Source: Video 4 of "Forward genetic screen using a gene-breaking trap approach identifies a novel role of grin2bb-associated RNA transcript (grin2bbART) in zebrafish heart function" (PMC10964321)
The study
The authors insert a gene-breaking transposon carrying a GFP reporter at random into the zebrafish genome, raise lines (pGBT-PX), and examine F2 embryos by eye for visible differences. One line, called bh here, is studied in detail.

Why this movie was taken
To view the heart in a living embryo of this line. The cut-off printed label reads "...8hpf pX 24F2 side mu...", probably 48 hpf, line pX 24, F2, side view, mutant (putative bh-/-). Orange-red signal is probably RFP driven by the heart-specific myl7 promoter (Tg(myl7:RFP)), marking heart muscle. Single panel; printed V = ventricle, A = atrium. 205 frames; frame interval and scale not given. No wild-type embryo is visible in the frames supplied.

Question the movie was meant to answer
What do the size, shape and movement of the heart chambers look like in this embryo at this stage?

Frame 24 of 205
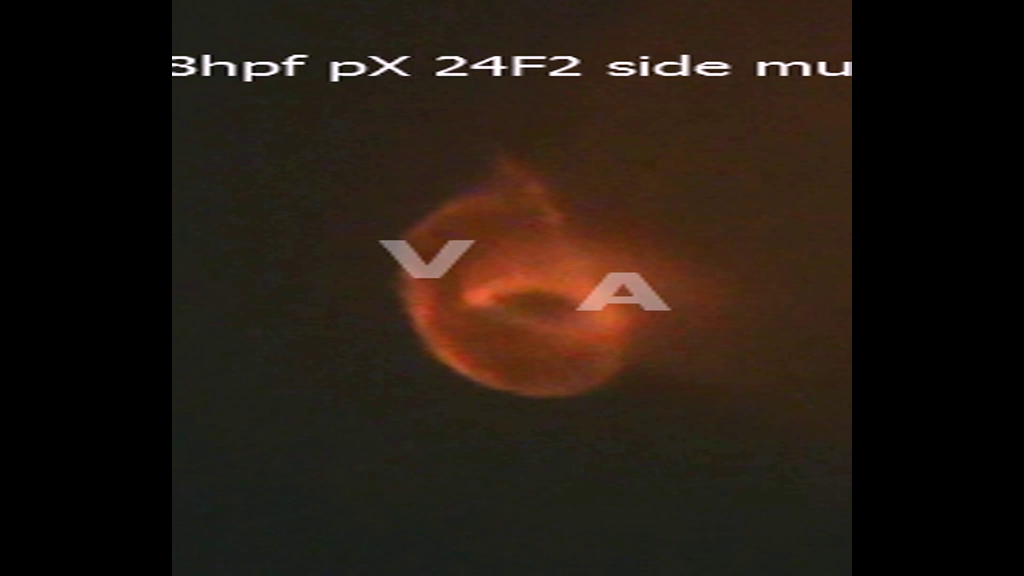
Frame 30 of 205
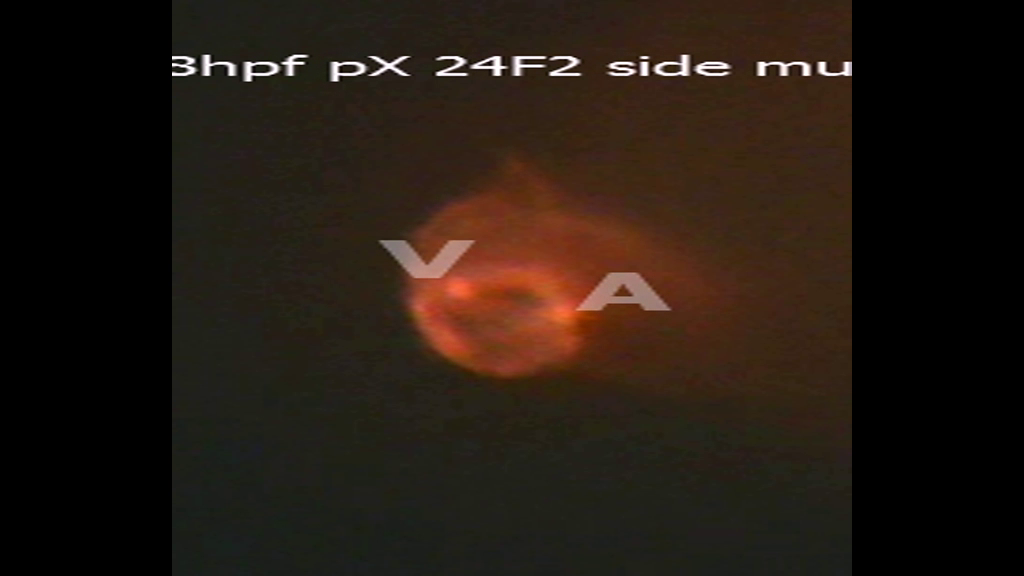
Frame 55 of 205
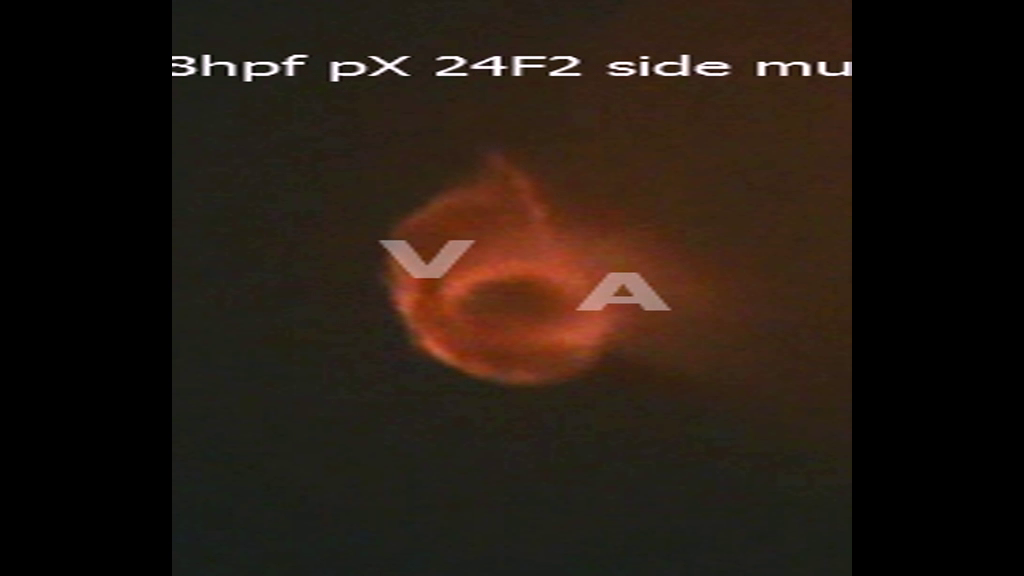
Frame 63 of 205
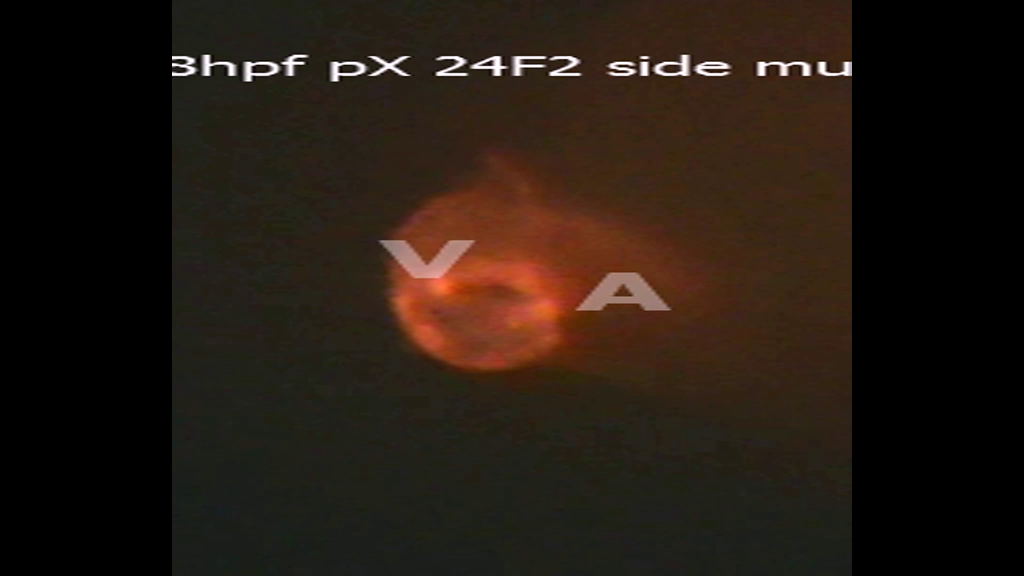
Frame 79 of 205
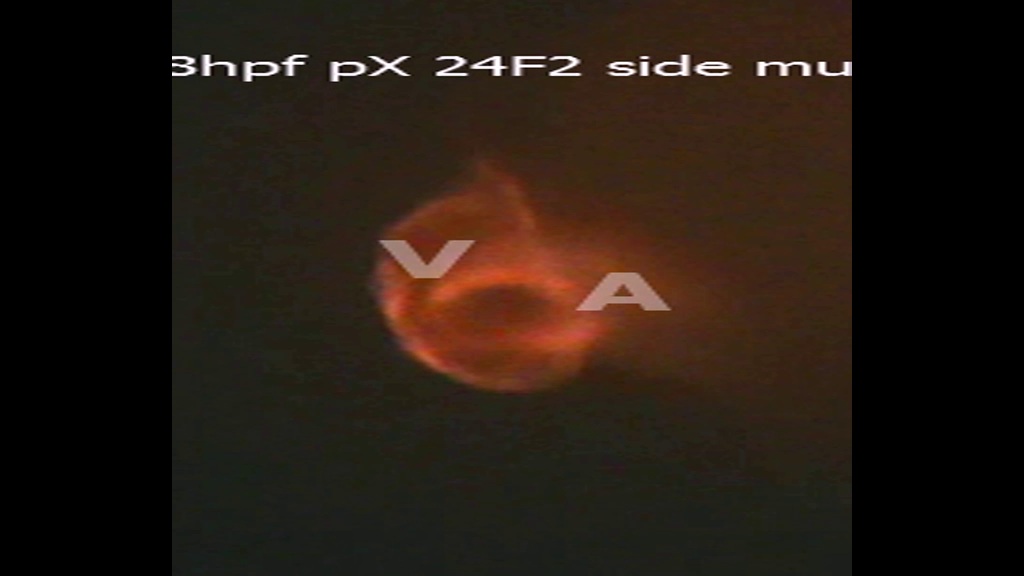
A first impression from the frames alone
Uneven beat intervals with a nearly constant filling-to-contraction lag. Seen: ventricular contraction starts near frames 26, 60, 83, 105, 139, 166 and 201, so intervals are about 34, 23, 22, 34, 27 and 35 frames. Each contraction follows abrupt filling by only a few frames, and nearly all the variation lies in the rest before filling. No unanswered atrial movement is visible in the long rests. Inference: impulse generation, or its exit from the inflow pacemaker, varies while atrioventricular conduction stays steady. Most intervals fall near 22-23 or 34-35, which could hint at skipped impulses from a faster pacemaker, but the 27-frame interval does not fit simple multiples and six intervals are too few. The background does not mention rhythm. My summary reported steady, shorter cycles in companion normal movies, but a shared frame rate is not established.

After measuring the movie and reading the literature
Mutant fish heart beats unevenly, chambers stay coupled
In this one two-day-old mutant zebrafish the heart waits a variable time before each beat, but in all seven beats the lower chamber empties after a similar short delay, an irregular heartbeat that the paper already reports for this line.

First, what could not be tested: electrical or calcium activity at the inflow, original timestamps, and other embryos of this genotype at this stage. The source of the irregularity is therefore inferred, and everything below about beat timing rests on one fish and six intervals.

The heart does beat unevenly. Its outline gives seven beats with atrial kicks 32.7, 23.7, 22.7, 33.2, 27.5 and 35.1 frames apart (CV 0.18). Emptying follows filling after 7.0-7.7 frames, so about 97% of the variation lies in the rest. Other measures give the same intervals but a looser lag, steady to about one frame and perhaps slightly shorter after long rests. Two of two normal 48 hpf movies are regular to about 2%.

Missing frames are an unlikely cause. After the first few frames the ventricle refills along a common curve that the next kick interrupts early or late, and early kicks start from a smaller heart. No frames repeat. The largest jump falls in a short cycle, so a loss of one or two frames remains possible.

Biologically, the trigger for atrial contraction seems to vary while each of seven visible kicks is answered. No kick-sized movement appears in six rests; the largest bump is under a fifth of a kick. The atrium is dim, so weak unanswered beats, and hence some conduction block, remain possible. Irregular firing and failure to leave the pacemaker were not separated; regular skipping of a faster rhythm fits poorly.

The same jitter is not in the other mutant-like fish. In Video1 the -/- heart stands still twice for hundreds of frames and otherwise beats about every 16 frames, while the +/+ heart beside it never stops. Video6 is slow but nearly regular. So three mutant-like fish show three rhythms: uneven, stopping, and slow.

The paper already reports irregular beating following slow beating at 2 dpf, citing SM2, the set this movie probably belongs to. It also reports pauses of 10 s to a minute, an adult ECG gap with no obvious P wave, and no calcium signal in pauses. I found no embryonic beat-to-beat intervals, no atrium-to-ventricle lag and no statement placing the fault upstream of the atrium. Failed impulse generation with normal conduction (PMC4335124) and sinus arrest in gene-break lines (PMC9642998) are known. What is left is a modest refinement of a reported phenotype in one embryo.

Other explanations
1. Dropped or repeated frames: about 5%. Against: refill curves that run together, smaller starting size in short cycles, no duplicates, regular normal movies. For: the largest frame jumps fall in the two short cycles; no timestamps.
2. Atrioventricular block with dropped ventricular beats: about 10%. Against: 0 kick-sized events in 6 rests, lag steady. For: the atrium is dim, one +160 bump exists, and lag tends to be shorter after long rests.
3. Anaesthesia, temperature or mounting as the main cause: about 10%. Tricaine was used and no sibling was filmed in this field. Against, only indirectly: +/+ in Video1 stays active beside the stopping -/-.
Within the favoured class: (a) sinoatrial exit block skipping beats of a ~11.3-frame pacemaker, disfavoured because 27.5 frames is 2.4 units, but six intervals cannot settle it; (b) variable pacemaker firing; (c) stretch-dependent triggering, with no fixed filling threshold since kicks start from 8,700-9,400 area units. These were not separated.

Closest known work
Nearest: PMC10964321 (source, opened): same line and movie set; reports irregular beating and long pauses. Left as new: only the per-beat timing of one embryo, with the variation in the rest and the lag steady. 
PMC4335124 (opened, passages): zebrafish schneckentempo/dlst, bradycardia with normal AV conduction, shown by pacing to be defective excitation generation; those hearts beat regularly. 
PMC9642998 (opened, passages): gene-break zebrafish lines with sinus arrest by adult ECG (dnajb6); adult, other genes. 
PMC7785991 and PMC7219707 (abstract only): mcu mutant resembling sinus arrest; sinus arrest criteria in adult zebrafish.

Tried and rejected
Background brightness as an independent clock: a 12-frame ripple appears, probably the video codec, so it cannot test camera drops. Atrial-body ROI right of the printed A: dominated by whole-heart drift, no usable beat. Area thresholds 105 and 115: endpoint clipped or beats lost. Skipped-multiple reading: not fitted by the 27.5-frame interval. PCA of Video1 +/+ did not resolve single beats, so only continued motion is claimed. Frames were not converted to seconds because the rate is not given; a shared rate between movies is assumed, so CVs are safer than rates. The claim that unevenness is a general feature of the mutants was dropped: 1 of 3.

